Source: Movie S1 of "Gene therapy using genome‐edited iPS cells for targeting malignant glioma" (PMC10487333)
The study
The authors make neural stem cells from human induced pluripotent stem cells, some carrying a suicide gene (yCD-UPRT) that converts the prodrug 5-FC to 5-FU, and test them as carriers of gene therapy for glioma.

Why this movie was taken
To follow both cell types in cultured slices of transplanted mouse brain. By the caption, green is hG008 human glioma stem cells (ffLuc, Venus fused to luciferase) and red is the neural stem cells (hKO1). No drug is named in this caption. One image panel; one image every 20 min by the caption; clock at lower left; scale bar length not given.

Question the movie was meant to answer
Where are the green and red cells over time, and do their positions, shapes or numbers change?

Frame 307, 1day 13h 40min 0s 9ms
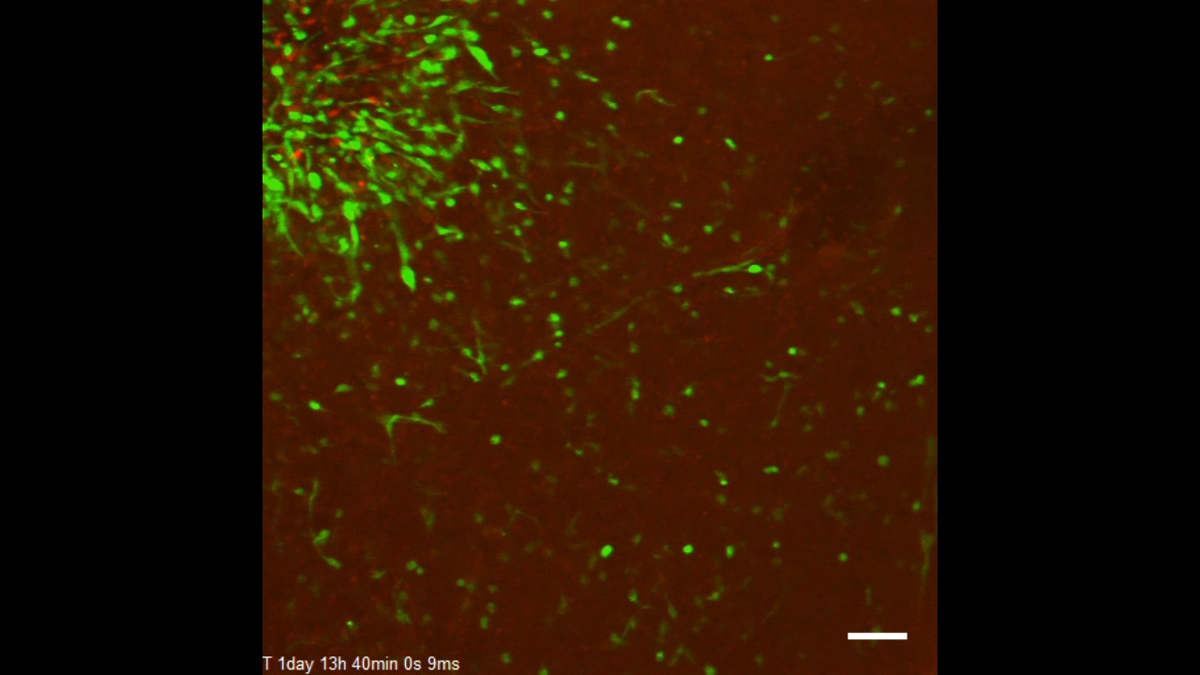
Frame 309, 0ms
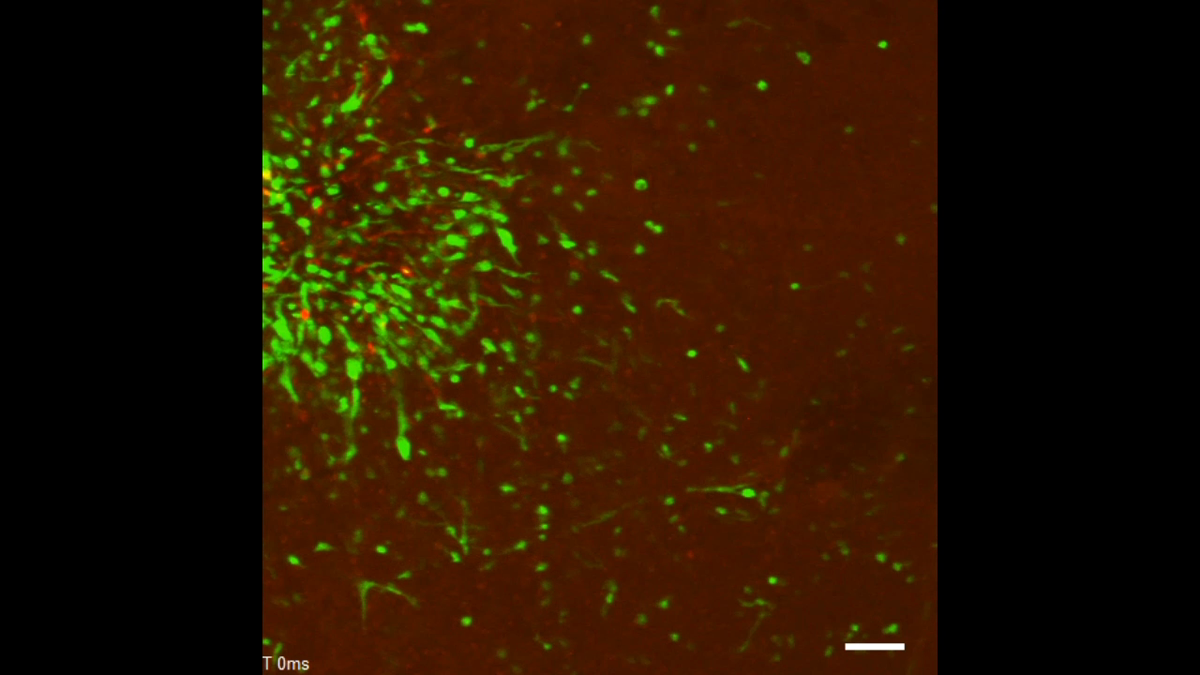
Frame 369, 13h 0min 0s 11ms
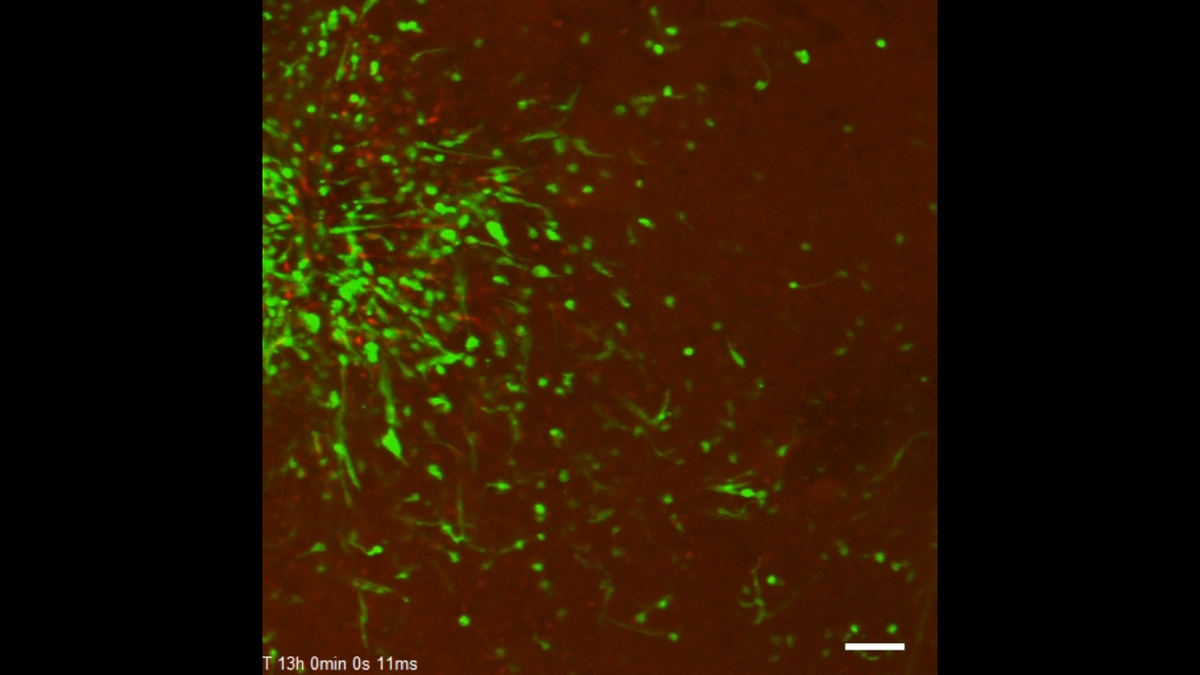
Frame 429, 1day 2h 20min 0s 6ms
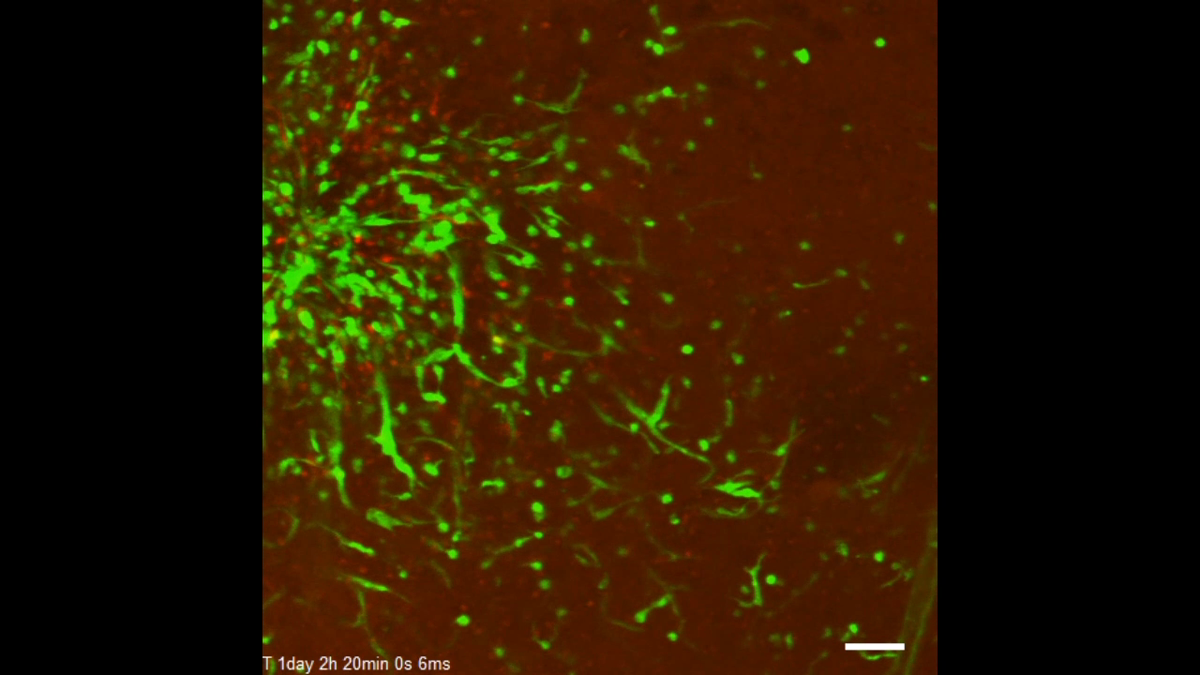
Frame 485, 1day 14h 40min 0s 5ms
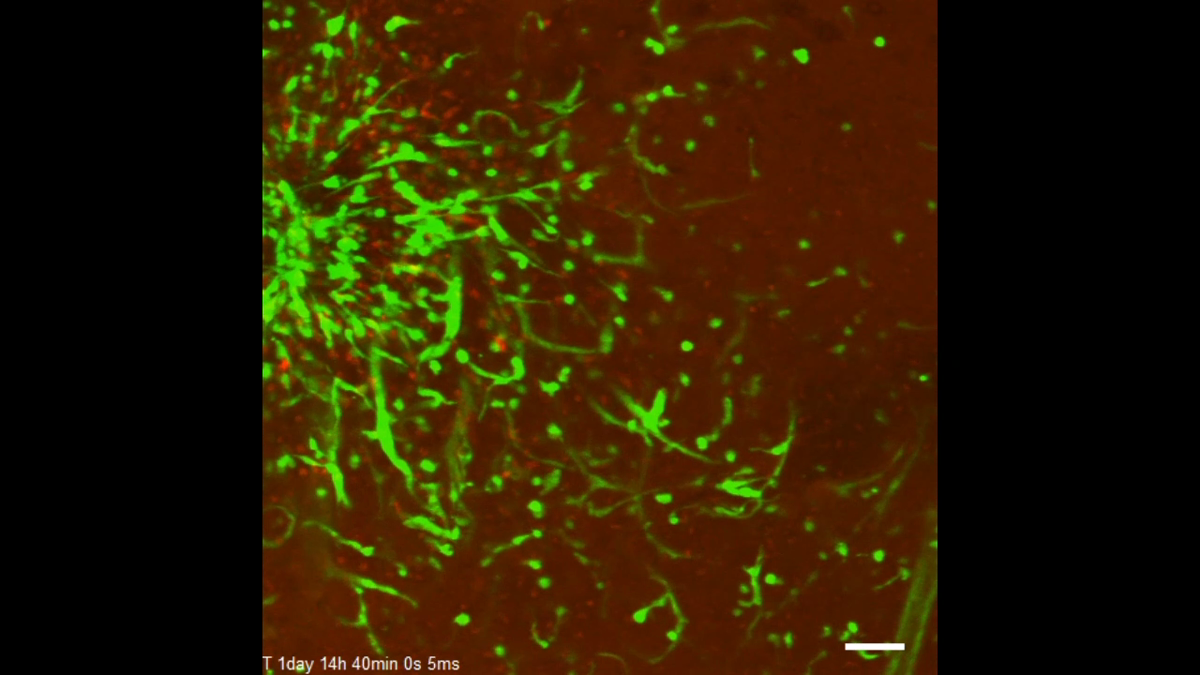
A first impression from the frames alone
A neural stem cell strand occupies a radial line before glioma spindles align on the same line. Seen: an hKO1-positive strand lies along this line from the start of the second recording and is clearest at about 4-10 h. At about 13 h a Venus-positive spindle appears on the inner part of the line, end to end with the remaining hKO1 strand. By 19 h to 1 day 7 h further Venus-positive spindles point along it. Inference: the two cell types may share one guide, or the neural stem cell process may itself serve as a scaffold, as radial glia do for neurons. The second reading would mean a therapeutic carrier cell can shape glioma paths. A vessel or fibre used by both is the simpler explanation, and the order could come from focus.

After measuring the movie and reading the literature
Stem cell precedes tumour cell on one line
On one line in one brain slice, a red neural stem cell lay hours before a green tumour cell stretched out end to end with it, but across 22 red strands such lines did not predict where tumour cells line up.

If tumour cells used a transplanted therapeutic stem cell as a rail, the carrier itself could shape invasion. The first reader saw a red strand on a radial line and, later, green glioma spindles on the same line. The tests that would name a cause (vessel, axon and matrix labels, z-stacks, ablation) cannot be run on this file; the one that can, whether red strands predict green alignment, came out against guidance.

The sequence is real, on 1 line. The red strand strengthens to 8-12 h and was already there before the recordings were joined. It is a moving cell rather than a standing fibre: its bright inner end slides outward, lingers, then slides again. On a hand-chosen inner segment, aligned green is ordinary until about 10 h, exceeds all 68 rotated lines at 13 h, and stays high for over a day. The new green ridge is end to end with red, within about a pixel.

Several measurements weaken the order. Green entered a stretch that strong red had left about nine hours before. A green body sat at the inner end from about 4 h, and a faint green ridge was perhaps on the line at the start. On the red strand's own early pixels, later green was not aligned (percentiles 0.21-0.46).

Nor does it generalise in this slice. Over 22 red strands, aligned green was average both after red (0.49-0.51) and before it (0.40-0.51). Of 101 green spindle detections, 7 lay on earlier red strands, fewer than for rotated copies. In favour of guidance, the raw mean is higher on strands than off them, and tracks score slightly more at 64 frames after red than before (0.50 against 0.40), but that nearly vanishes with another centre. Averaging could hide a rare effect.

There is no independent repeat: Movie S3's untreated arm is this slice, Movie S2 with U87 shows no excess, and the treated arm has too few strands.

Both cells using radial paths, with red ahead here, fits best; chance selection is a close rival, and the nulls do not separate them. The path is inferred. The paper says the converse, that stem cells migrate along glioma cells; its Figures S2C and S7 could not be opened. The nearest known result is oncostreams, where tumour and non-tumour cells align together; the group reported hG008 on axon bundles and near vessels, and NSC co-culture reduced glioma migration. What is new is only the time order on one line.

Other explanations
1. Chance: one line picked by eye in a radial field, about 30%. For: 22 tracks show no excess before or after red. Against: end-to-end match within about 1 px and a sharp onset at 13 h, though the line was chosen after seeing it.
2. The NSC or a track it leaves guides the glioma cell, about 6%. For: 1 line in order; raw mean aligned green on strands exceeds rotated lines at every lag of 8 frames or more (8.4-13.3 against 6.1-7.7), and tracks score slightly higher 64 frames after red than 64 before (0.50 against 0.40; only 0.47 against 0.44 with another centre). Against: no excess by percentile; green present near the line early; strong red gone about 9 h before green; S2 percentiles 0.60, 0.50, 0.35, 0.43 at lags 0-64. A rare effect or an invisible thin track is not excluded.
3. Focus or rising green brightness makes green appear late, about 4% as the whole cause. For: green brightens throughout and depth is unknown. Against: the front advances steadily. That neighbours stay sharp is by eye only.
Checked artefacts: the join is at 307/309, before the event; whole-field drift is about 3 px to frame 451 (3.1, 2.5 px), but local tissue also deforms, as the strand's tilt changes. Red bleed-through does not explain the bright spindle: no green peak at the red y at frames 345-351, when red is strong.

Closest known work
Nearest: PMC9232499 (opened, passages): oncostreams, bundles of aligned spindle glioma cells in which non-tumour cells align too and both are spread through the core; not preferentially along axons. Same: two cell kinds sharing lines in a core. Different: no implanted human NSC, no single red-then-green line.
PMC10487333 (source, passages): same cells and slice; NSCs migrate along glioma cells.
PMC6503361 (opened, passages): same group and hG008 line; migration along axon bundles and in perivascular areas; no NSCs.
PMC3519902 (opened, passages): NSCs contact and encircle glioma cells, never the reverse; process extension then soma displacement, like the red cell here; hydrogel.
PMC5652754 (opened, passages): NSC co-culture or medium reduced glioma invasion and migration in vitro.
PMC6818150 (search opening only, not opened): U251 routes in slices.
Left as new: only the time order on 1 line. My 7 searches gave no hit on transplanted NSC processes guiding glioma; that is a limited search.

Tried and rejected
Dynamic-programming tracing jumped between red cells; replaced by fixed-band kymographs and ridge profiles. The first strand test (32 detections) counted repeats and tested only green at or after red; a check groups 47 detections into 22 tracks, adds green before red and a second centre, and stays null. Red under bright green is ignored, so overlap is under-counted. Sensitivity: the score reaches 0.96-1.00 on late focal detections and 1.00 on the focal inner line, but averaging within tracks hides it: at most 2 tracks reach 0.95 at any lag. The S3 same-slice run (percentiles 0.58, 0.46, 0.29, 0.23 at lags 0-64) is at half scale and crosses an unmasked stage jump, so it is not used, though it also shows no excess. Speeds in microns not given: the 58 px bar has no stated length.

